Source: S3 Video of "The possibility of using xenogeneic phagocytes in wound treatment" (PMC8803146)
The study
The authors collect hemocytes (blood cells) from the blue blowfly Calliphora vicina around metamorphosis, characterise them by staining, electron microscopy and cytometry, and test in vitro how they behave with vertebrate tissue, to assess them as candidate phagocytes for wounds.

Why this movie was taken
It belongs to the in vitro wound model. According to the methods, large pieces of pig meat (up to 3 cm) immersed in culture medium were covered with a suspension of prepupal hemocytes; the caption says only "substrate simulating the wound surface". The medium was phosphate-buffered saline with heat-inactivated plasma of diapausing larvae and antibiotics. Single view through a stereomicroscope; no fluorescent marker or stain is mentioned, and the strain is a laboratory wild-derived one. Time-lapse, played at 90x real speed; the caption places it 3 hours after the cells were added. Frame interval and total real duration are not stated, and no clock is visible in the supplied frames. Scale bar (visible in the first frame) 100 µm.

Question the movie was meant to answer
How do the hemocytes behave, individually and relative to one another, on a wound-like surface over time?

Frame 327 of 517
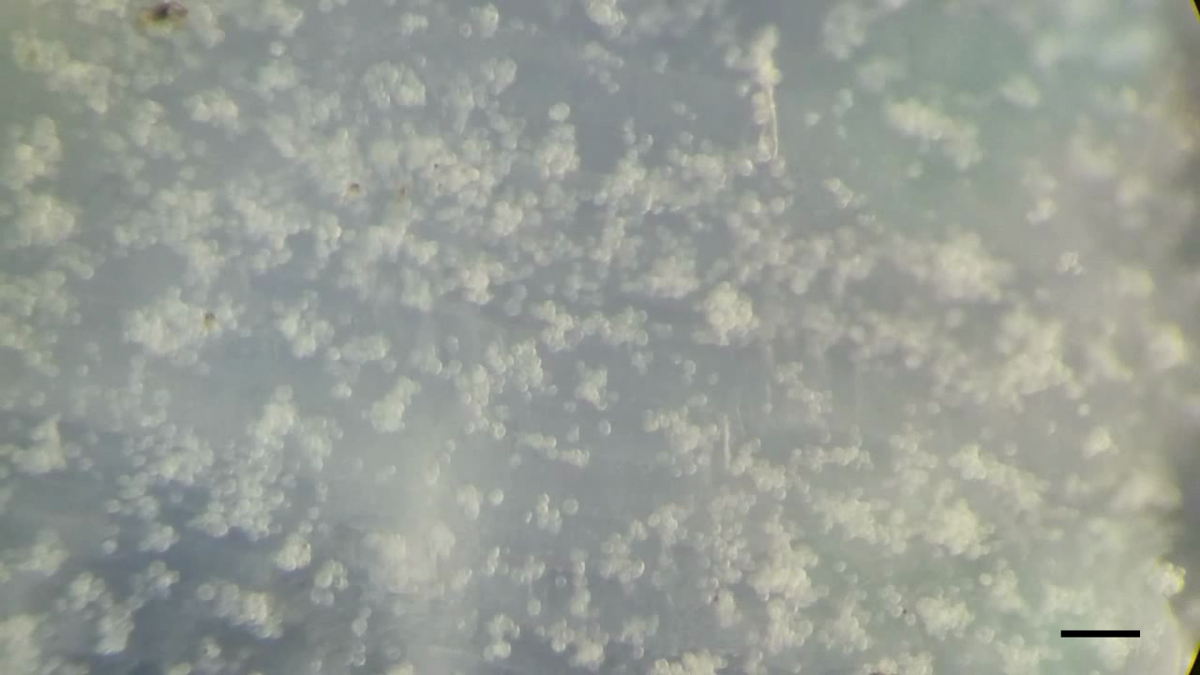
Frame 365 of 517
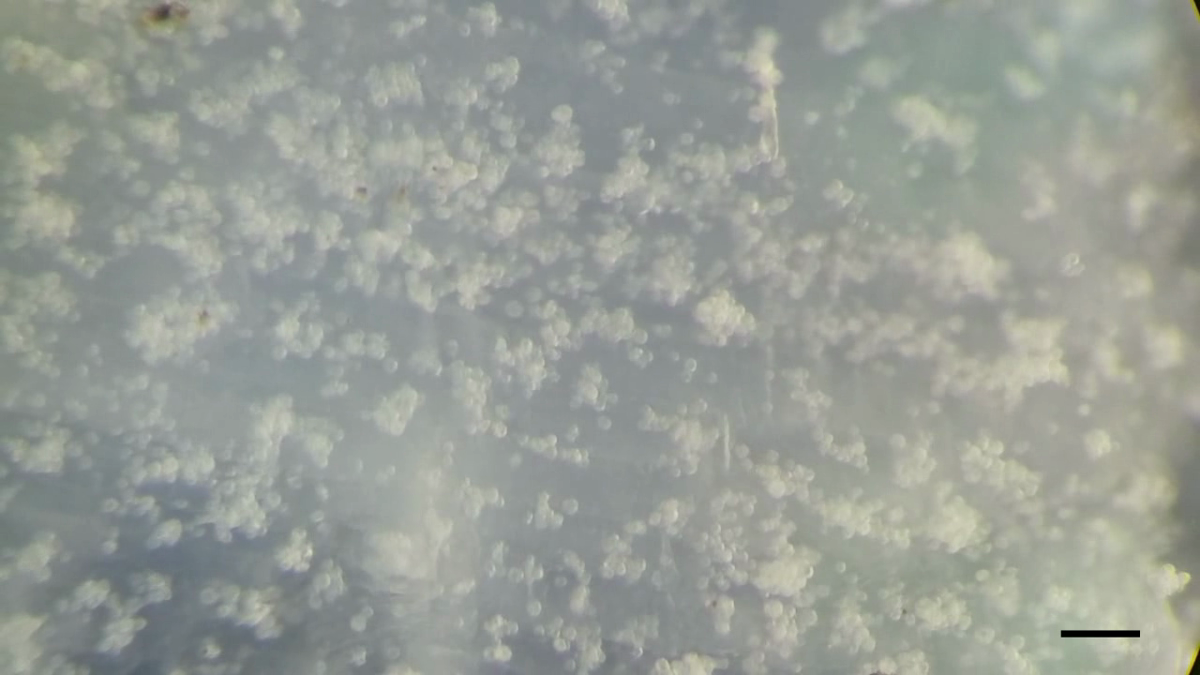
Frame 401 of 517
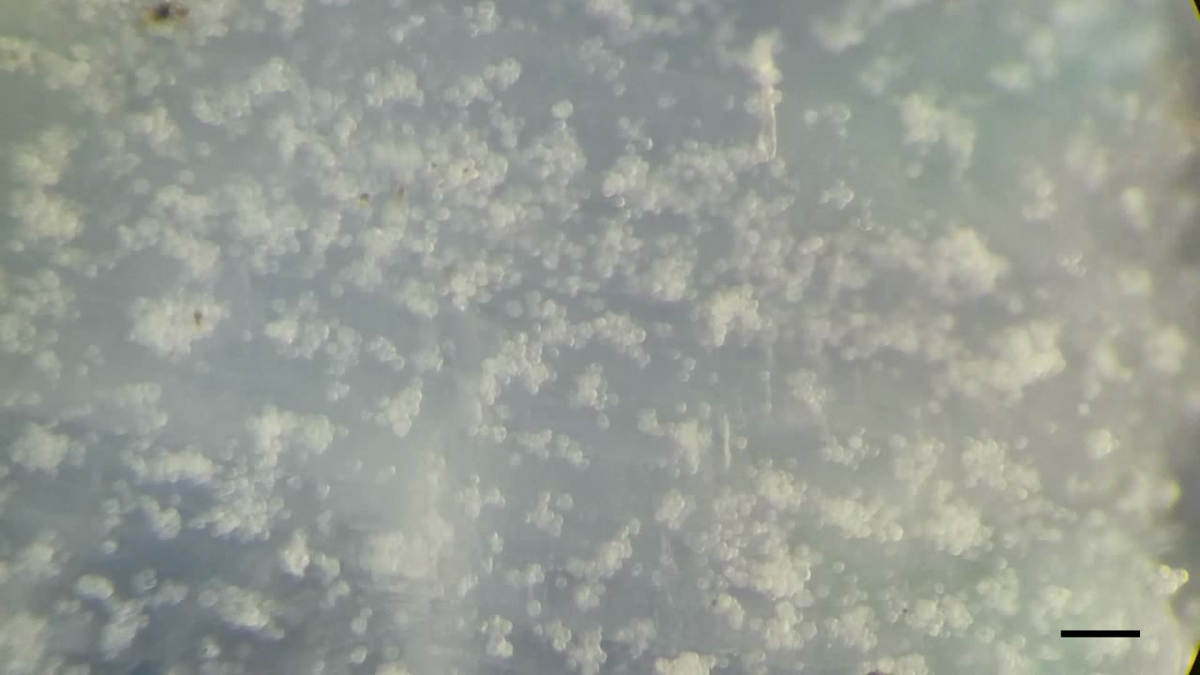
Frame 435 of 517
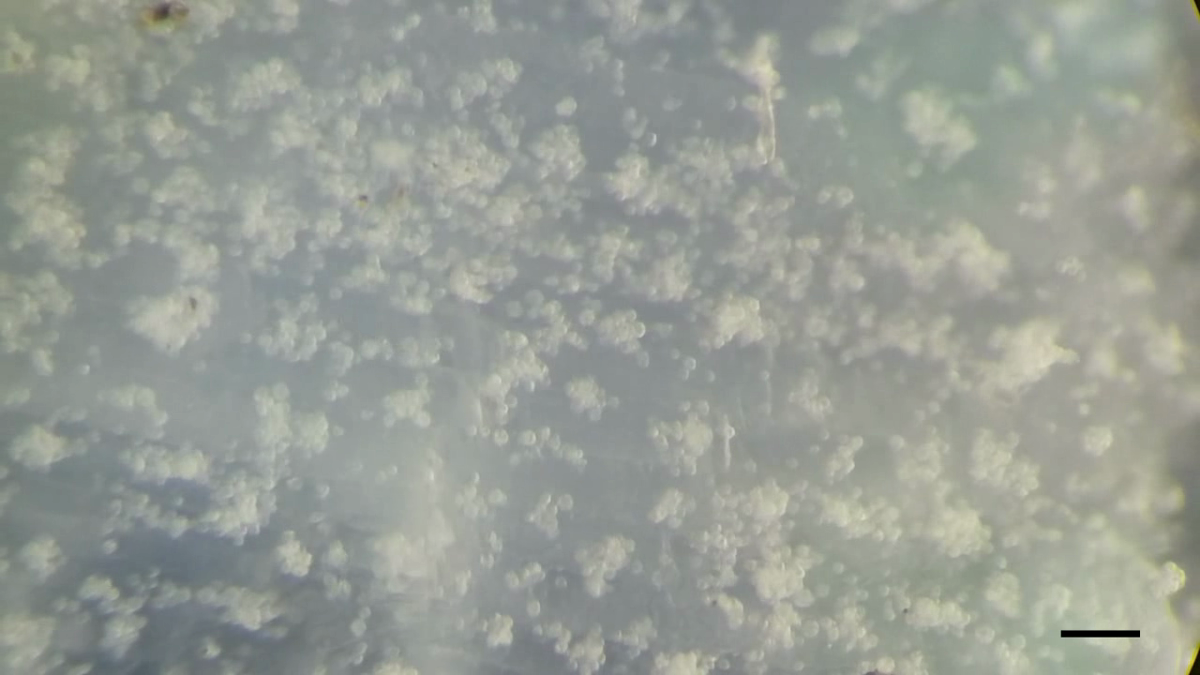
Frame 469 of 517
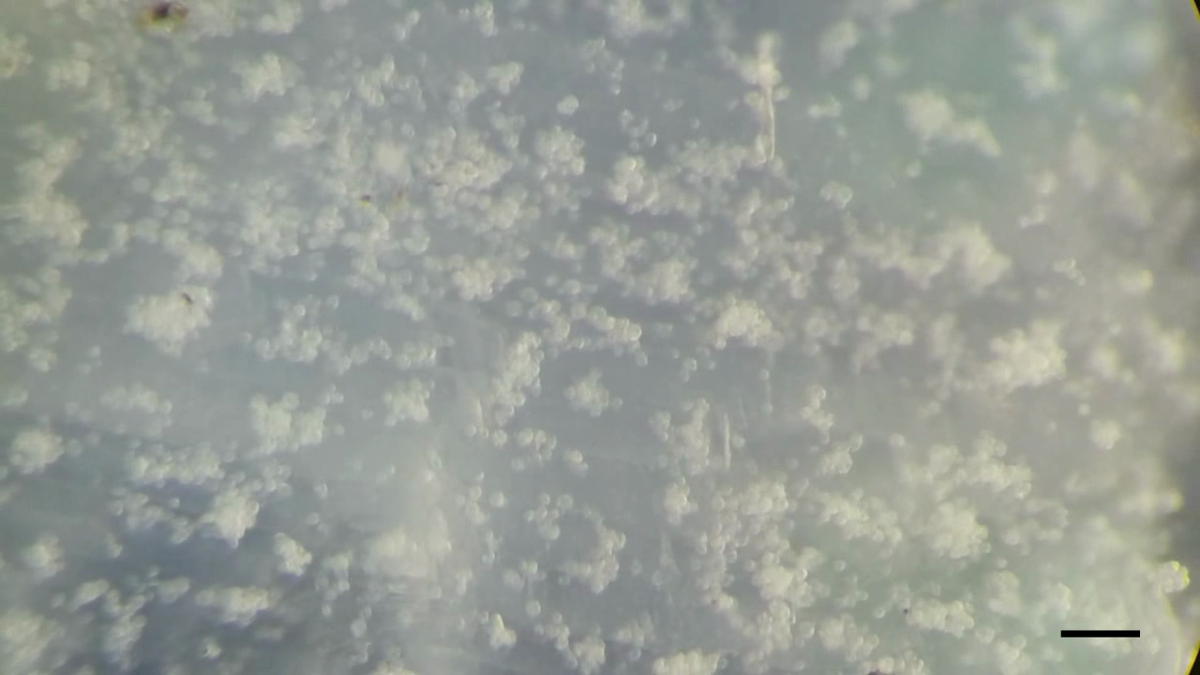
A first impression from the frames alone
An aggregate retracts, rounds up and carries a dark particle with it. The hemocytes of this aggregate start as an elongated group with the dark particle near its right end and loose cells beyond it. From about frame 325 the cells beyond the particle are drawn in, the outline becomes compact, and the particle moves up and leftward with the mass until it meets the group above. The particle hardly moves for the first half of the movie, while other tissue marks stay fixed throughout, so the transport has an onset and is not drift. It fits collective contraction or hauling of debris, possibly a first step of nodule-like capture. Rigid rotation of the cluster, or cells crawling beneath the particle, would look similar. Uptake is not shown.

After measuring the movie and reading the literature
A blood-cell clump compacts and carries a grain
On a piece of meat, one clump of blowfly blood cells became more compact, shifted a dark grain by about 50 micrometres and joined a neighbouring clump, while the surface beside it stayed still and motion rose across the whole field.

What the causal claim needs comes first: fixed cells, actin or myosin inhibitors, inert beads and depth imaging. None exists here, so the cause of the movement is untested.

What is seen concerns one clump of blowfly blood cells on pig meat, with a dark grain near its right end. The grain creeps about 10 px upward early, rests in frames 150-320, and leaves its place for good at frame 343, ending about 49 µm up and left. Faint surface patches beside the clump stay within a pixel, so drift or a sliding surface does not explain it. The outline becomes smoother, solidity rising from about 0.7 to 0.9 (0.87 in an uncut mask). The clump meets the group above by about frame 440.

Several measurements go against the first reader or limit me. The cells beyond the grain were not drawn in from frame 325: the distance from grain to right edge had already fallen from 38 to 27 px by frame 175, and then varied between 22 and 36. Projected area is not a reliable sign of contraction, because it is as low at frame 193 as at 457. Flow inside the clump shows negative areal strain and little rotation, but it misses much of the translation. Other large clumps do not become rounder.

The onset is also not special to this grain. A second brown grain in another clump starts at frame 323 and moves nearly the opposite way, so 2 of 2 trackable grains moved. Patch motion rises gradually about 2.5-fold over frames 270-400. Warming, activation or a changing frame interval could do that; there is no clock.

My best account is a cohesive, mobile cluster carrying an attached grain as cargo, at about 75%. Unit contraction cannot be told from cells crawling inward one by one. Uptake is not shown, and nodule-like capture has no positive support.

The paper already says that these cells form mobile clusters through cooperation in clearing debris, and S1 shows, by eye, a cluster gathering round a muscle fragment and shifting; S2 gave no clear equivalent. The nearest other paper I opened reports Drosophila hemocytes carrying eaten muscle fragments in the pupa. What is left as new is a single clump becoming compact with an attached grain on vertebrate tissue: a modest new case of known behaviour.

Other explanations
1. Stage drift or the local surface carrying the grain: <3%; patches stay within 1 px, second grain moves nearly oppositely.
2. Rigid rotation alone: about 5%; under 6 degrees per window by flow and an outline change it would not give. Against this: the grain's bearing about the centroid changes from about 15 to 55-65 degrees, and the flow fit underestimates motion, so some rotation or rearrangement is possible.
3. Cells crawling beneath or around the grain one by one, without unit contraction: about 40%, not separable here; overlaps with the best explanation.
4. Pull by the upper group at or after contact (about frame 440): about 25% as a contributor.
5. Nodule-like capture or melanisation: about 5%; the grain is dark from frame 1, no microbe was added, antibiotics were present.
6. Onset made by a change of frame interval or playback: about 20%; the rise is gradual over about 100 frames and no duplicate frames were found, but there is no clock.
7. Focus or depth change making the outline look compact: about 10%; whole-field sharpness was not recovered as a local test and no depth data exist.

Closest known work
Nearest: PMC12393715 (passages opened): Drosophila pupal hemocytes carry phagocytosed muscle fragments whose tracks match those of the cells. Same: fly metamorphic phagocytes transport debris. Differs: in vivo, cargo inside individual cells. Left as new: one clump on vertebrate meat that becomes compact with an attached grain.
PMC8803146 (source, opened): mobile clusters in debris clearing, same cells and movie; no tracking of cargo.
PMC10321396 (passages opened): granulocyte aggregates capturing microbes in nodules; no movement of a cluster with cargo.
PMC6780253 (passages opened): Bombyx clusters form and break up after E. coli; infection and melanisation.
PMC8699444 (passages opened): aggregated extracellular traps holding bacteria; no transport.
PMC3744071, PMC3863427 (search openings only): integrins and ecdysone in hemocyte migration.

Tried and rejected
First trackers (parts of) locked on gaps between cells or started from wrong positions; a check replaces them. The third brown grain was dropped for that reason. Field-wide rounding: median solidity of large clusters stays 0.73-0.76 and cluster size does not grow steadily, against a general compaction. Early frames show compression jumps (7-8, 16-17) and were left out of baselines. Two moving, cell-bearing patches near the aggregate could not serve as substrate marks. Searches on contracting hemocyte aggregates, coelomocyte and macrophage clusters and dewetting gave no closer match.

